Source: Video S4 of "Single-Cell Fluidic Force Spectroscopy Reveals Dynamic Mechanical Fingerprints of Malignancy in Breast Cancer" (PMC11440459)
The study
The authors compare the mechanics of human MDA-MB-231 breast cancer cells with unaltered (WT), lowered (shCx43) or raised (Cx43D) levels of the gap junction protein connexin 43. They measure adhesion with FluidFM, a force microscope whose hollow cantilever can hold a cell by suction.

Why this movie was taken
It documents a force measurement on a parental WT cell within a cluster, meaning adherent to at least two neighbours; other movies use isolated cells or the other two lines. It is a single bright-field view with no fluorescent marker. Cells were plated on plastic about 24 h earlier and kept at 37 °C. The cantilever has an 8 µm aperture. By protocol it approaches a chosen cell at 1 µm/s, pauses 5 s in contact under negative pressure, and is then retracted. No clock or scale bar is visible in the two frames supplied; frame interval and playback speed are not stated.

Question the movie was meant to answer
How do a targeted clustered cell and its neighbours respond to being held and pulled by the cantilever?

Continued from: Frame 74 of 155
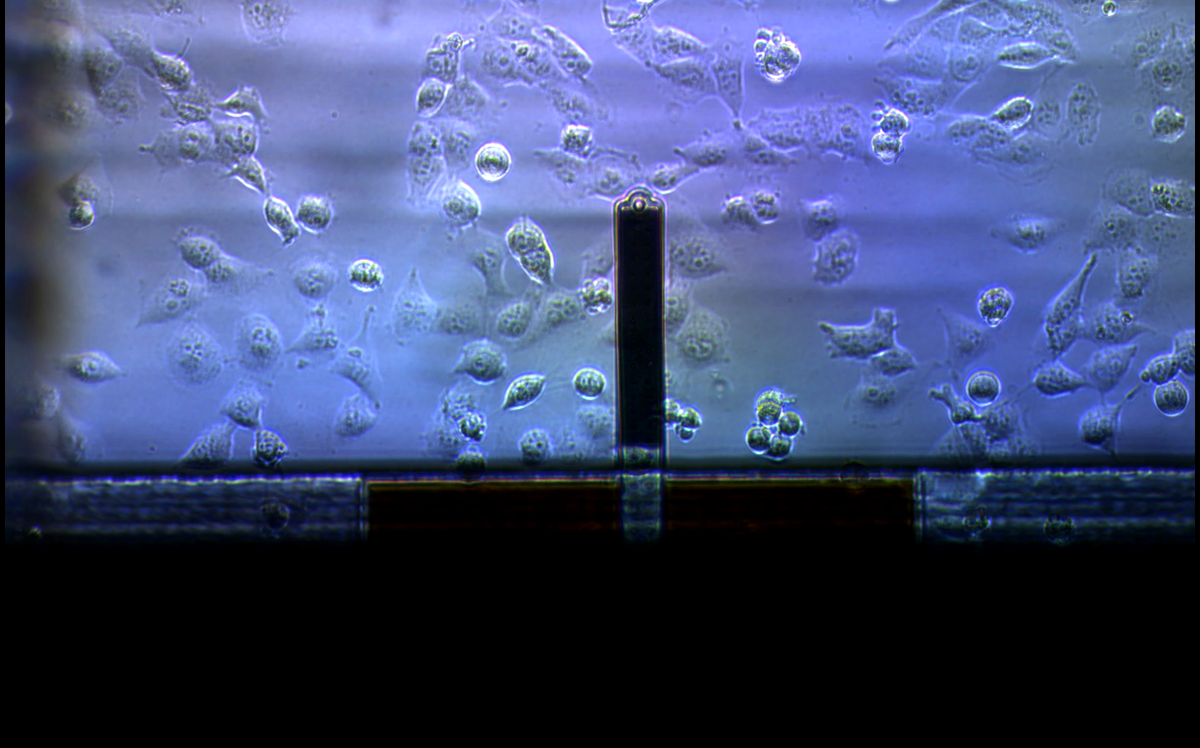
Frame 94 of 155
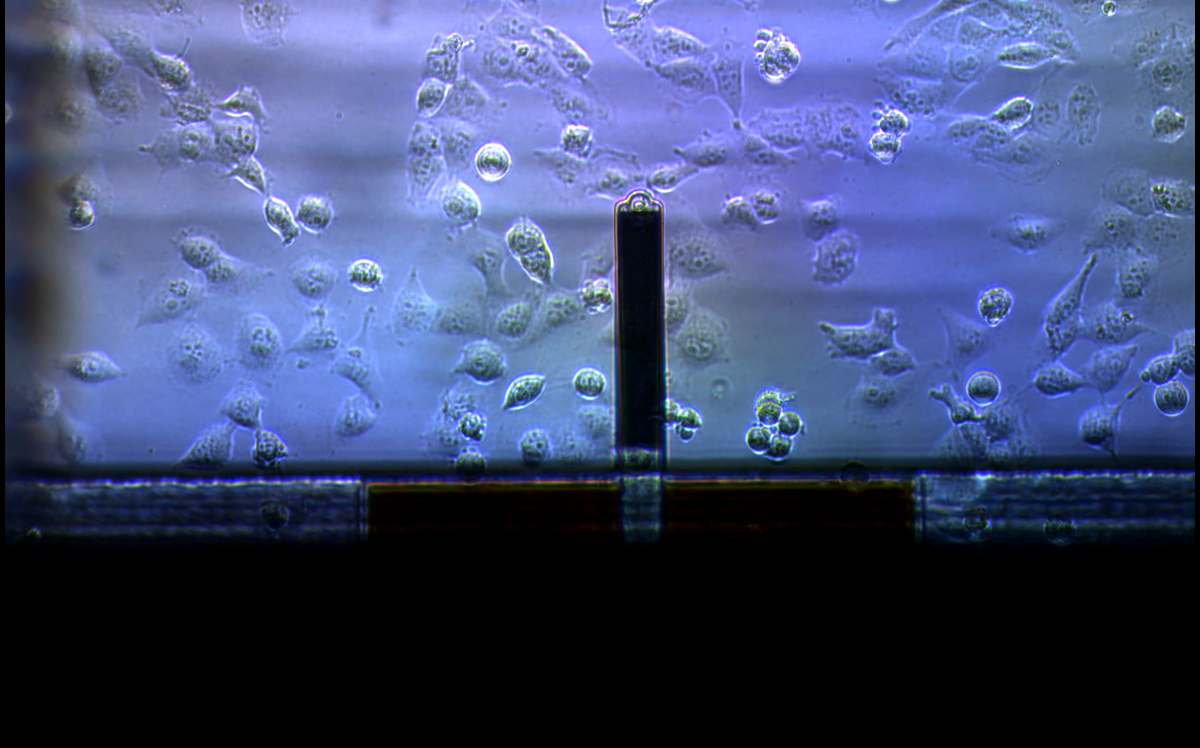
The neighbours of the covered cell begin to recoil, the first sign that it is being pulled from the cluster. After a long steady hold, the cantilever's end starts to change at about frame 89 and keeps changing in every frame: its front edge draws back and the aperture brightens, as expected if the lever rises and unbends. Retraction has therefore probably begun.

The flat cell just ahead follows within two frames. Its near margin slides away from the tip, and its contents darken and shift. The elongated cell's margin starts to draw back slightly later, at about frame 92, and by less. Both move away from the aperture rather than toward it, so they are not being dragged along. Their shared contacts with the target are probably slackening or giving way, letting each cell's own actomyosin tension pull in the freed edge.

The cell beyond the elongated one, the two-compartment cell and more distant cells do not move, so the response is confined to the immediate neighbours and a general focus change is unlikely. The target itself stays hidden, so its stretching cannot be seen.

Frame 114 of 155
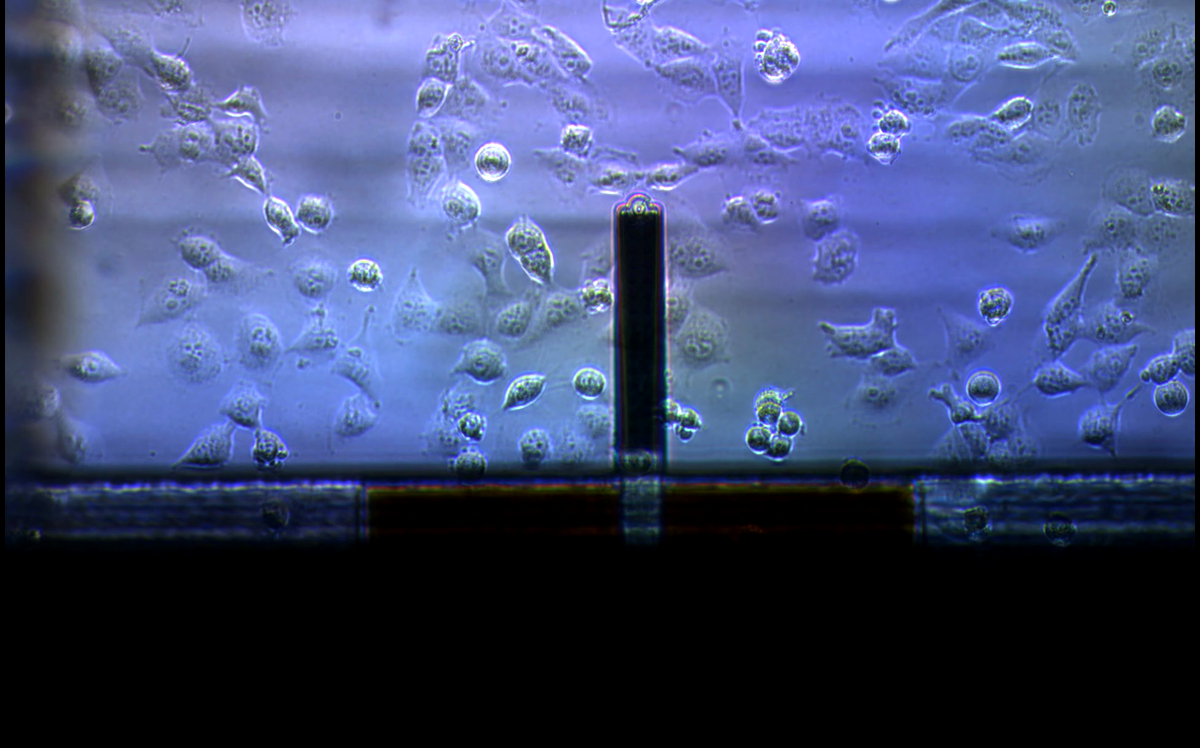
The target's neighbours recoil strongly as the cantilever finishes rising. The lever's outline changes steadily until about frame 104 and then holds, so the lift was probably completed there or the lever left the range in which focus reports height. Over the same frames the flat cell's margin retreats fastest, then slows sharply. By frame 114 it has drawn back by about a fifth of the target's width, and its spread body has gathered into a compact, bright-edged band. The elongated cell's margin also brightens and retreats, by less than half as far.

Brighter, closer edges suggest taller, more rounded cells. Fast shortening followed by slow shortening is what a tensed, viscoelastic cell would do when an attachment is lost, so the target's contacts with both cells have probably given way. Less shadow from a rising lever could add brightness, but would not move margins.

The two neighbours remain joined to each other by a thin bridge with a dark knot, and the cell beyond the elongated one does not shift. The disturbance therefore stops within about one cell, while plastic adhesions hold the neighbours' bodies.

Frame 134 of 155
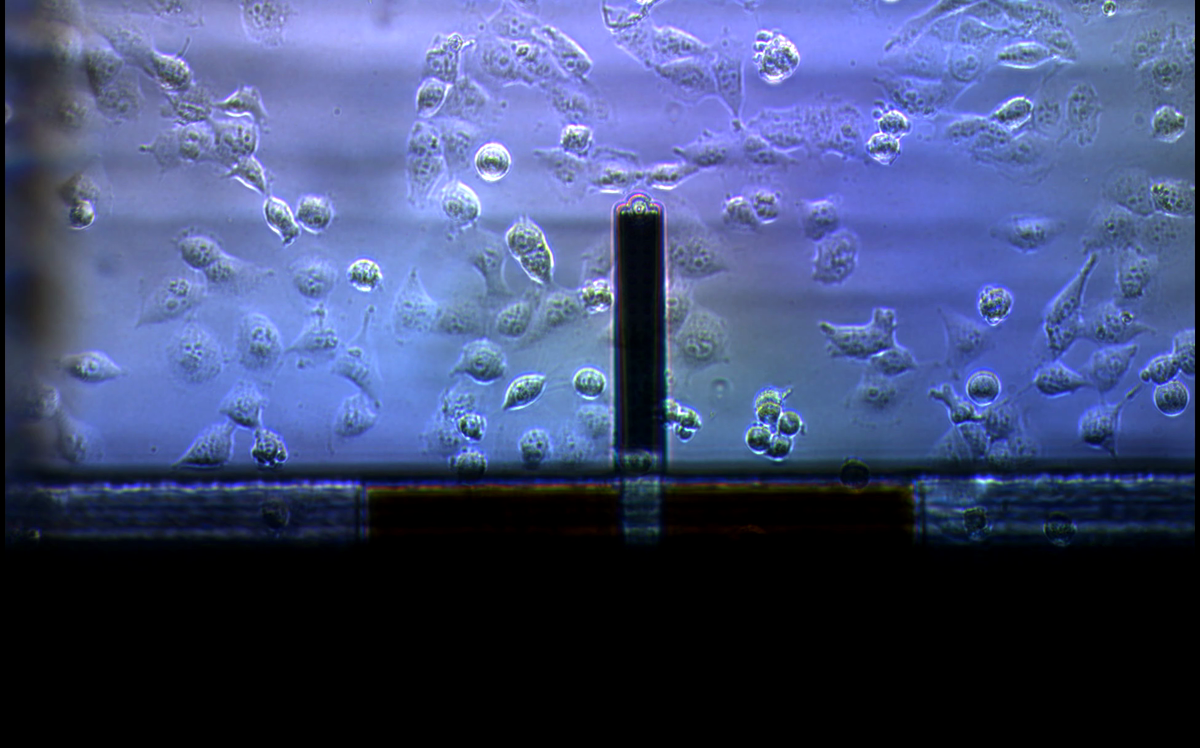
The neighbours are still relaxing, but slowly. The flat cell's margin creeps a little farther from the tip, several times more slowly than during the lift, and the elongated cell's margin creeps less. Both keep their bright edges. The cantilever's outline is now steady, so this movement comes from the cells and not from continued pulling.

Slow creep after fast recoil fits viscous relaxation of the cortex, with myosin probably still shortening the edge that lost its partner. It also argues against shadowing as the cause of the brightening, because the shadow is no longer changing while the shape still is.

The thin link between the two neighbours neither stretches nor breaks, and cells on either side of the shaft hold their positions. Loss of the target has evidently not unzipped the rest of the group: remaining contacts and integrin adhesions balance the tension. The target's site is still covered by the lever, so its complete removal is likely but not yet shown.

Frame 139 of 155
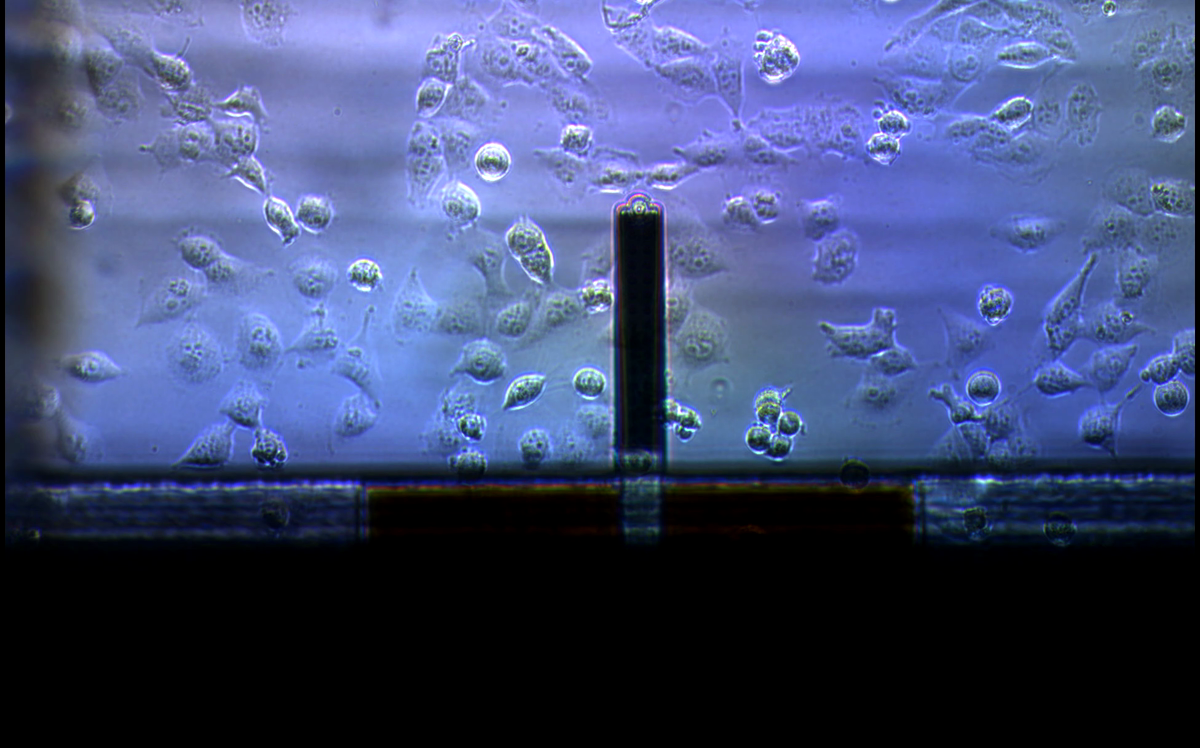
The cells hardly change, so the neighbours' recoil has almost run out. The flat and elongated cells keep their compact, bright-edged shapes and their link to each other, with only a trace of further creep. The tip's outline is steady, so no new pull is visible; the target, if it came away, is being held above the layer or has been let go out of sight.

The two-compartment cell beside the shaft gives a check on how far the disturbance spread: the fine spikes at one end, probably retraction fibres or filopodia, and the tapered end touching the cells below all stay in place. Such thin structures should shift before a well-anchored cell body does, so no detectable load is reaching this cell. It was not in visible contact with the target, so its stillness shows only that the response stayed local, and says nothing about the strength of the target's own junctions.

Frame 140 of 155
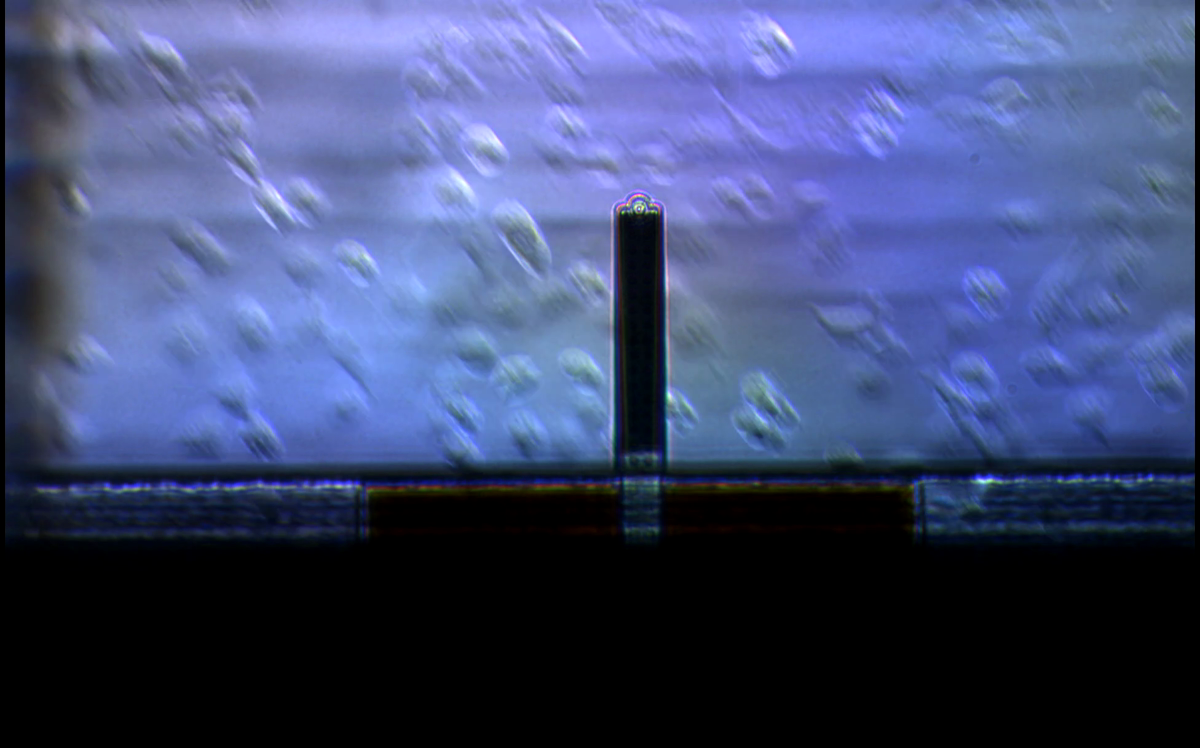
The cells are being carried with the dish again, an abrupt end to the long stillness and not a cell response. Rounded cells, the two-compartment cell and distant groups all streak along one diagonal and shift by a similar small amount, while the cantilever stays sharp. Lost margins and processes are therefore motion blur, not retraction or broken contacts.

The move also tests for tethering. The flat and elongated neighbours travel away from the tip with the rest, and neither lags or trails a visible strand, although blur could hide a thin one. If either were still joined to a target held on the lever, it should have been held back, so those contacts have probably parted completely. The small rounded structure at the tip stays with the cantilever. It includes the aperture ring, and any captured cell would lie there too, but its outline cannot be separated from the probe. The target's former site is only starting to move clear of the tip.

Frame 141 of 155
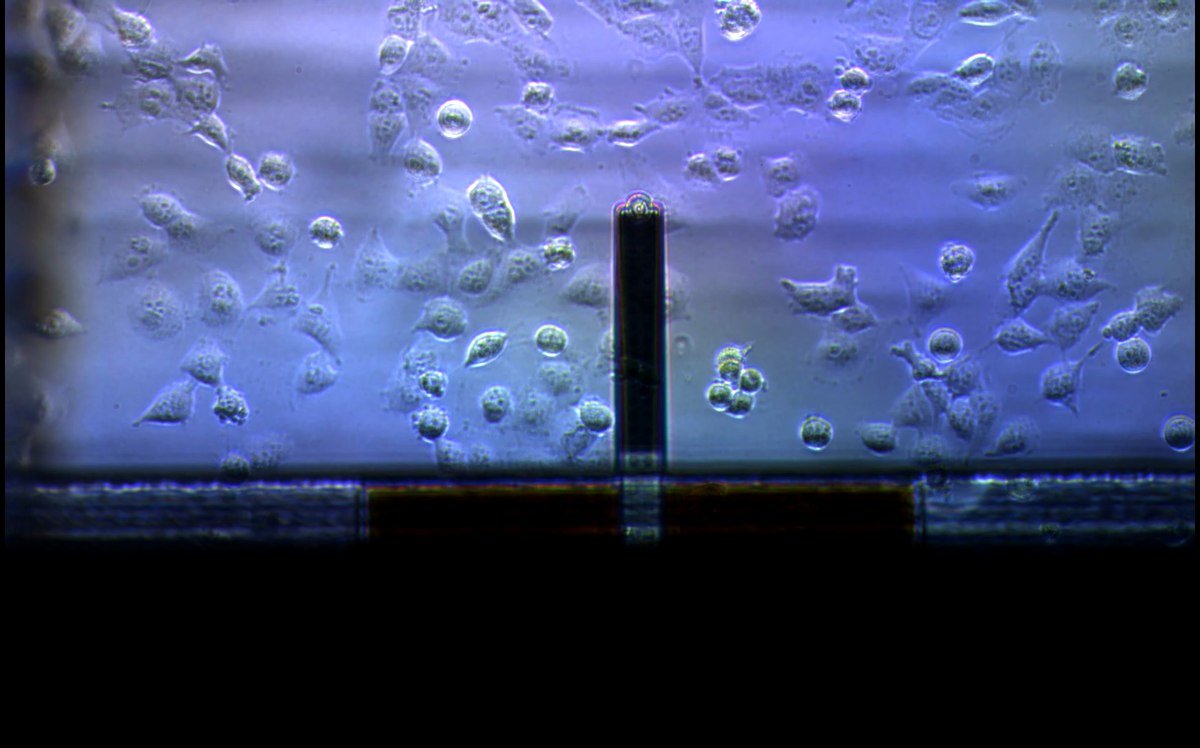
The target is gone from its place in the cluster. The dish has carried the layer on by most of a cantilever width and slowed, and the plastic that lay beneath the aperture is exposed. Where a compact cell sat before the approach there is now bare surface with one small dark speck, perhaps a remnant. Suction and retraction have therefore probably lifted the cell off largely whole.

Its neighbours remain. The flat and elongated cells lie end to end along the gap, still joined to each other, with bright, retracted margins even though the lever no longer shades them. The tapered cell on the other side, whose process ran to the target, now ends free near the gap. No strand runs from any of them to the cantilever, so these contacts have parted.

Elsewhere the layer is intact: the two-compartment cell still tapers into the group below it, and a fine thread still links a spindle-shaped cell to a round neighbour. Such slender bridges survive the dish move, so its drag is unlikely to have removed the target. A captured cell could hide under the tip, where the rounded structure persists.

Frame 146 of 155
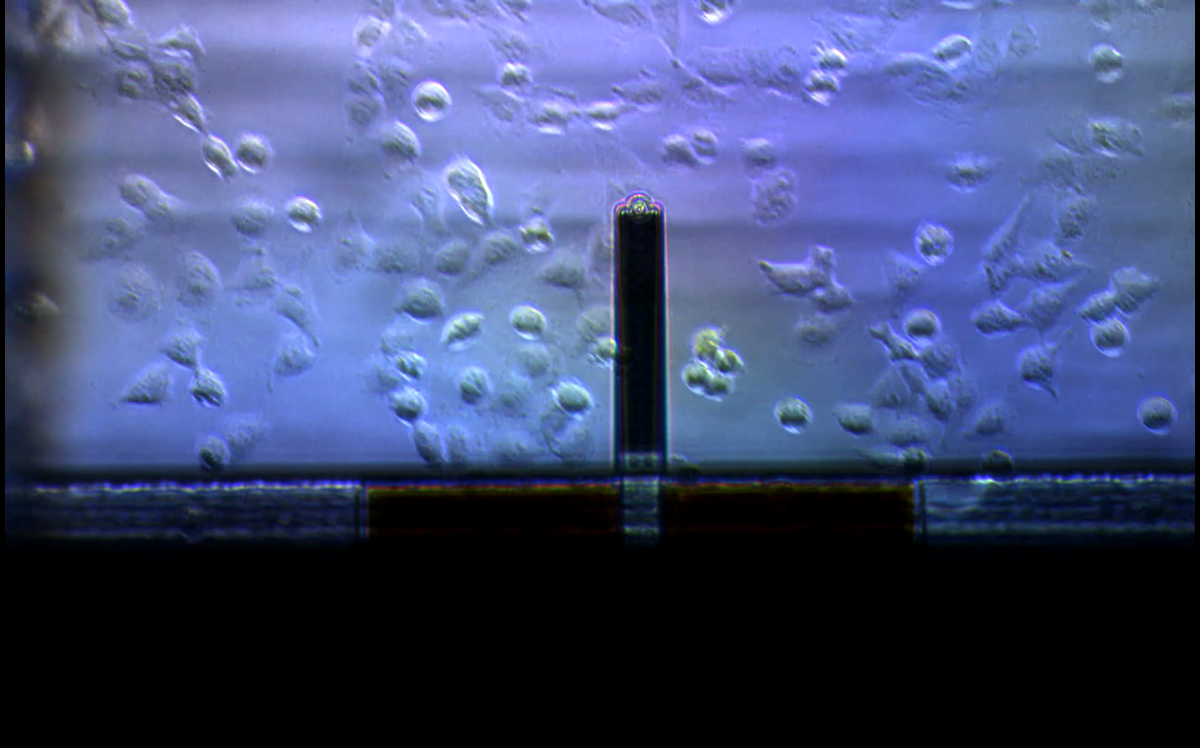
The cells stay anchored to the plastic as the dish carries them again, after a near-standstill, farther from the tip along the same diagonal. Spread cells, the two-compartment cell and even the cluster of round cells beside the shaft all shift by about the same amount. The spindle-shaped cell and its round neighbour keep their spacing; their thread is lost in the motion blur, which is not evidence that it broke.

A bright, round cell slides out from under the shaft in step with the others, so at least this hidden cell was not stuck to the lever. The flat and elongated cells that bordered the target also travel away together, without lagging or trailing a strand, which supports complete separation from whatever the tip holds. The gap they face stays empty. The rounded structure at the tip stays put. The aperture ring is part of it, and was visible before any contact, so it does not by itself show a captured cell; one held beneath the tip would be hard to distinguish.

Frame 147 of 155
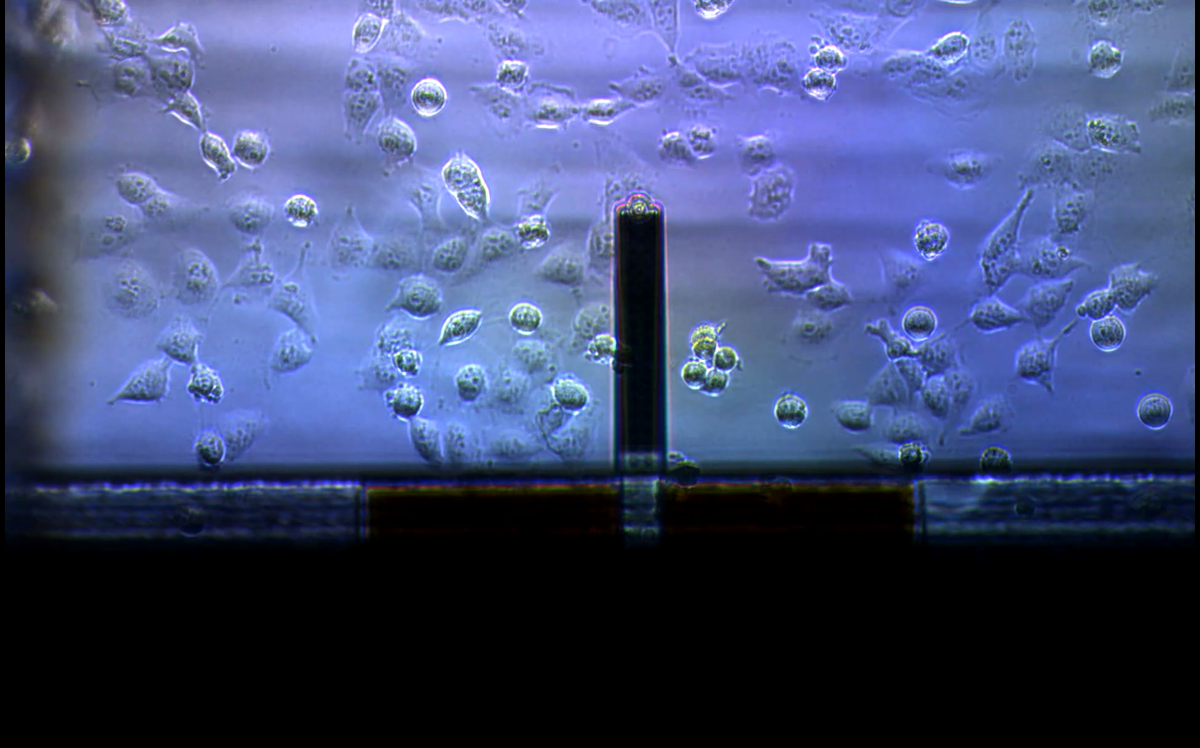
The cells come through this second move still anchored: the dish has almost stopped, and fine structure returns throughout the layer after only a small further shift. The spindle-shaped cell again shows a faint thread toward its round neighbour, confirming that its loss at frame 146 was blur and not rupture. The two-compartment cell keeps its end spikes and its tapered contact with the cells below, so even its most easily deformed structures carry no visible strain.

The vacated site is now well clear of the tip and still looks bare, apart from the small speck, which has moved with the dish and so is stuck to it. The flat and elongated cells facing the gap keep their compact, bright-edged shapes.

The thin, granular, well-spread cell at the tip is the neighbour that lay on the far side of the target, beside the shaft, and has simply been carried under the lever. Its exposed edge keeps its place relative to the layer, so unlike the two cells ahead it shows no clear recoil; broad adhesion to the plastic or a weaker contact with the target could explain that.

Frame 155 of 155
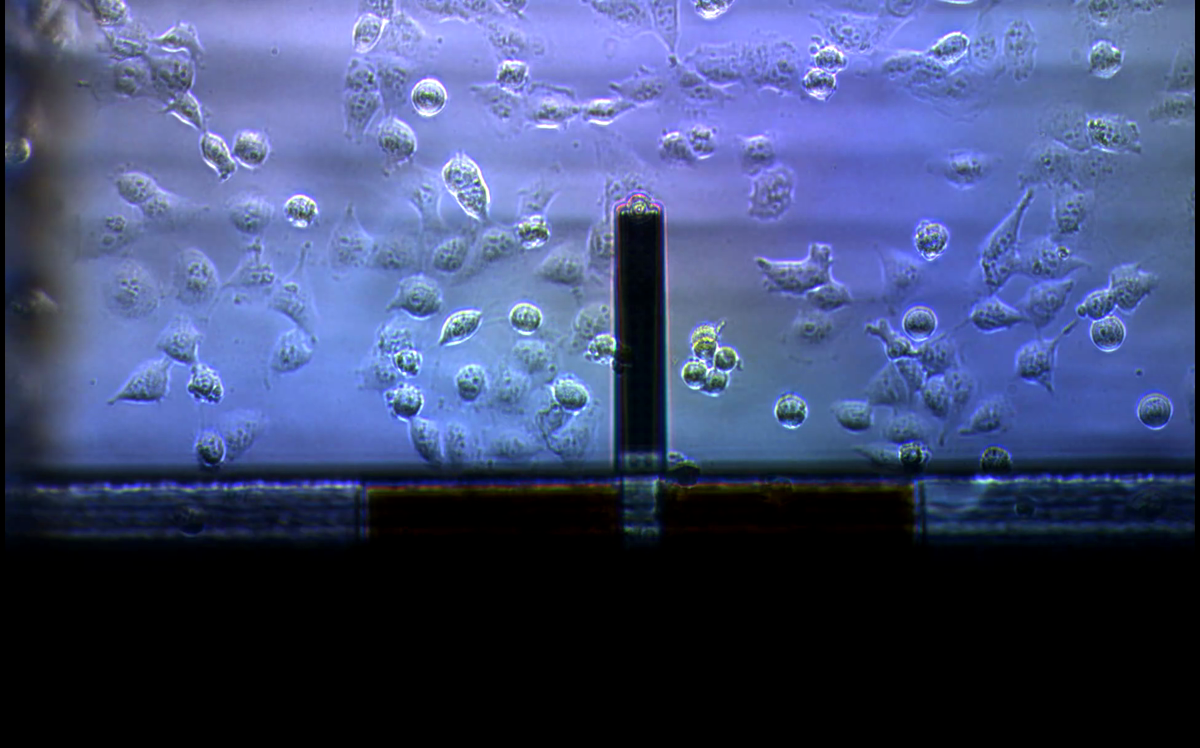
The cells did not visibly change once the dish stopped, so the layer ends the movie in mechanical balance, with one cell missing. The neighbours' recoil has stopped: the flat and elongated cells hold their retracted, bright margins without moving back toward the gap, and the fine bridges and tapered tails farther away neither recoil nor lengthen. No cell spreads into the bare site, which fits an interval short compared with the time cells need to extend and form new adhesions.

Across the movie, then, the target was probably pulled off the plastic and out of its contacts, and the two cells ahead of it answered by drawing back and becoming more compact. They stayed attached, and cells one step farther away did not move. The target's contacts therefore transmitted, or had been sustaining, tension between neighbours, but yielded before the neighbours' hold on the plastic did. The lever hid the target throughout, so these frames cannot give the order in which its plastic and cell-cell attachments broke, or the forces; the force curves would be needed for that.

